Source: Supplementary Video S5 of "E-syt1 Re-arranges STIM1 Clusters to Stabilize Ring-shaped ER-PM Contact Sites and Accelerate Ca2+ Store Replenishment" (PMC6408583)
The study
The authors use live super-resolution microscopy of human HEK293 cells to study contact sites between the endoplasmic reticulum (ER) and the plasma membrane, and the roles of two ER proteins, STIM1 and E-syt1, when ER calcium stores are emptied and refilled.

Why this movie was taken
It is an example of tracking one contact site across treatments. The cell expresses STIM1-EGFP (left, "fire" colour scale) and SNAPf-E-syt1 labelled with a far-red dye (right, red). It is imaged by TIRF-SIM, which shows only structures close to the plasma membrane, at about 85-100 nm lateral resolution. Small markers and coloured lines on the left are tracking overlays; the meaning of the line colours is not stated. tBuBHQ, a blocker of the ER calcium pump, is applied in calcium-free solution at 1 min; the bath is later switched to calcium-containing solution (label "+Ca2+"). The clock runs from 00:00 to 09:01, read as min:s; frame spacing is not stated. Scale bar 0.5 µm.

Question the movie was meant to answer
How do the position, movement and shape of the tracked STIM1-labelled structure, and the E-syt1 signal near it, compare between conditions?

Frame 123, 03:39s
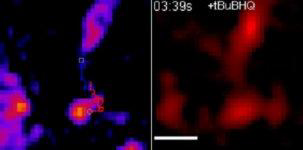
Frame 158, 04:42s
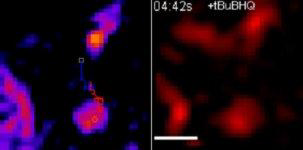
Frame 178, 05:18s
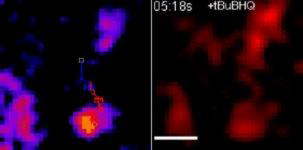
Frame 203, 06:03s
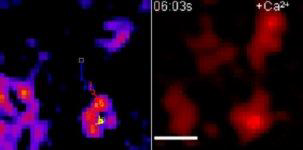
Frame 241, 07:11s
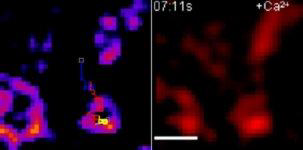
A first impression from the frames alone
The first STIM1 gap opens away from the E-syt1 peak. Seen: at 05:20 E-syt1 jumps to about a third of its signal in view, but its peak lies over the remaining STIM1 core, about 0.2 µm from the new gap. It reaches the gap only at about 05:52-06:03. Inference: simple displacement of STIM1 by an E-syt1 plug does not explain the first step. The ER sheet may thin, open or lift first, with E-syt1 later occupying or stabilising that zone. Alternatively, calcium acts on STIM1 and E-syt1 independently. The two channels may not be exactly simultaneous or registered.

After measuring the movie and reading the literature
A contact-site gap opens beside E-syt1's brightest spot
At one contact site in one cell, a short-lived dent in the STIM1 patch appears about 0.14 micrometres from the brightest E-syt1 spot when calcium returns, but E-syt1 also rises inside the dent within about two seconds and the whole image jumps sideways at that frame, so which came first cannot be told.

This rests on one contact site in one cell. The STIM1 patch formed during store depletion acquires a dent on its right side at frame 179, as the calcium label appears, and E-syt1 brightens sharply. The first reader was right that the E-syt1 maximum is not in the dent: it is 123-148 nm away in 5 of 5 frames, over the surviving STIM1 core. Measured registration error is about 40 nm or less. Although the red display appears rescaled per frame, the E-syt1 signal relative to the rest of the view still steps from 0.41 to 0.64.

The stronger reading, gap first and E-syt1 later, is less secure. E-syt1 in the gap exceeds its earlier range in 4 of 5 frames; only in frame 179 does it lag. The dent mostly refills (2 of 12 frames with a hole) and re-opens from 196 (9 of 11), and even then the E-syt1 maximum is within 60 nm in only 3 of 11 frames. There is no clean arrival.

Nor do the data show that E-syt1 pushes STIM1 aside. I first found anticorrelation in the gap, but it is absent in the finding's own window and reverses later, so I withdraw it. In other movies, the first two tracked rings in each of S3 and S4 open over E-syt1 (4 of 4), yet 5 of all 12 post-calcium holes are born 61 nm or more from its maximum. The S3/S4 red panels are saturated and mark different ER labels; S2, the only other STIM1 movie, gave no onset hole to measure. In this movie the left-hand STIM1 structure has holes in 13 of 38 frames before calcium, with little local E-syt1. Gaps without much E-syt1 therefore exist, although these may be spaces between tubules.

The birth itself is poorly recorded. At exactly the label change the whole view shifts right by 2-3 pixels in both channels, and STIM1 correlation is the lowest of 100 pairs. Methods describe separate recordings per condition. A cut and a perfusion nudge look alike here. The gap survives shift correction; its order relative to E-syt1 does not.

The source paper reports rings enclosing E-syt1 and draws the ER dipping away at the centre, without offset or order. The offset is seen; mechanism is untested. I judge this an eccentric case of known ring formation, needing continuous recording, bead registration and many STIM1 sites.

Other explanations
1. A real first step not made by local E-syt1 (sheet lifting or thinning, or calcium acting on STIM1), about 20%. For: the offset in 5 of 5 frames and the lag in frame 179; 5 of 12 offset holes in other movies; the large STIM1 structure at left has holes in 13 of 38 frames before calcium (141-178; E ratio 0.07), rising to 27 of 28 after, and 3 tracked pre-calcium KDEL gaps in S4 have E ratio 0.42-0.55. Against: the paper says STIM1 puncta without E-syt1 overexpression stay unchanged when calcium returns (Fig. S3), though these cells keep endogenous E-syt1; 4 of 4 first rings in S3/S4. The left-hand holes may be spaces between tubules.
2. The apparent birth is created by a cut, pause, nudge or refocus at the solution change, about 20%. For: one-frame shift in both channels and correlation minimum exactly at the label change; Methods describe separate recordings per condition. Against: the other label change (34 to 35) shows no such full-field jump, and the gap remains after allowing for the shift (97 to 44 at 4 px). Cut and nudge cannot be told apart; both hide the order of events.
3. Channel misregistration or sequential exposure, about 5%: residual 0-3 px against 12 px, and the offset lasts 5 frames. No bead calibration seen.
4. Display scaling as source of the E-syt1 jump: rejected; the scale-free ratio still steps 0.41 to 0.64.

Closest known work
PMC6408583 (source, opened) is nearest: same rings enclosing E-syt1, same experiment. Left as new: only the 140 nm offset of the first transient STIM1 gap at one site.
PMC9405863 (review, opened at passages): repeats the source's ring result and cites partial E-Syt1/STIM1 co-localisation in HeLa and distinct E-Syt1 and STIM1 contact sites in COS-7 by cryo-electron tomography, so offset domains are not surprising; no gap timing.
PMC5069484 (opened at passages): calcium-dependent extension of STIM1 junctions during store-operated entry, with lower STIM1-Orai1 FRET at gaps under 20 nm; no E-syt1 imaging seen in the passages.
PMC6658532, PMC7468131, PMC11274662, PMC5823543: search openings only, not opened. Six searches; no paper reporting gap birth offset from E-syt1 was seen.

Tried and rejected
Anticorrelation of STIM1 and E-syt1 in the gap (r = -0.42 over 179-230): retested with normalised E-syt1, circular shifts, control ROIs and sub-windows; absent in 179-206 and reversed in 231-302, so withdrawn as support. Claim that E-syt1 rises in the gap in the very same frame: withdrawn; clear only from frame 180. Misregistration and display scaling. Convex-hull gap finder: chose hull edges; replaced by hole filling and fixed ROIs. Upper-right structure as a second S5 site: only 2 frames passed. Change map r = 0.61 contaminated by the field shift. The 'fire' scale was inverted with a standard table (median residual about 12 colour units), so STIM1 values are ordinal.

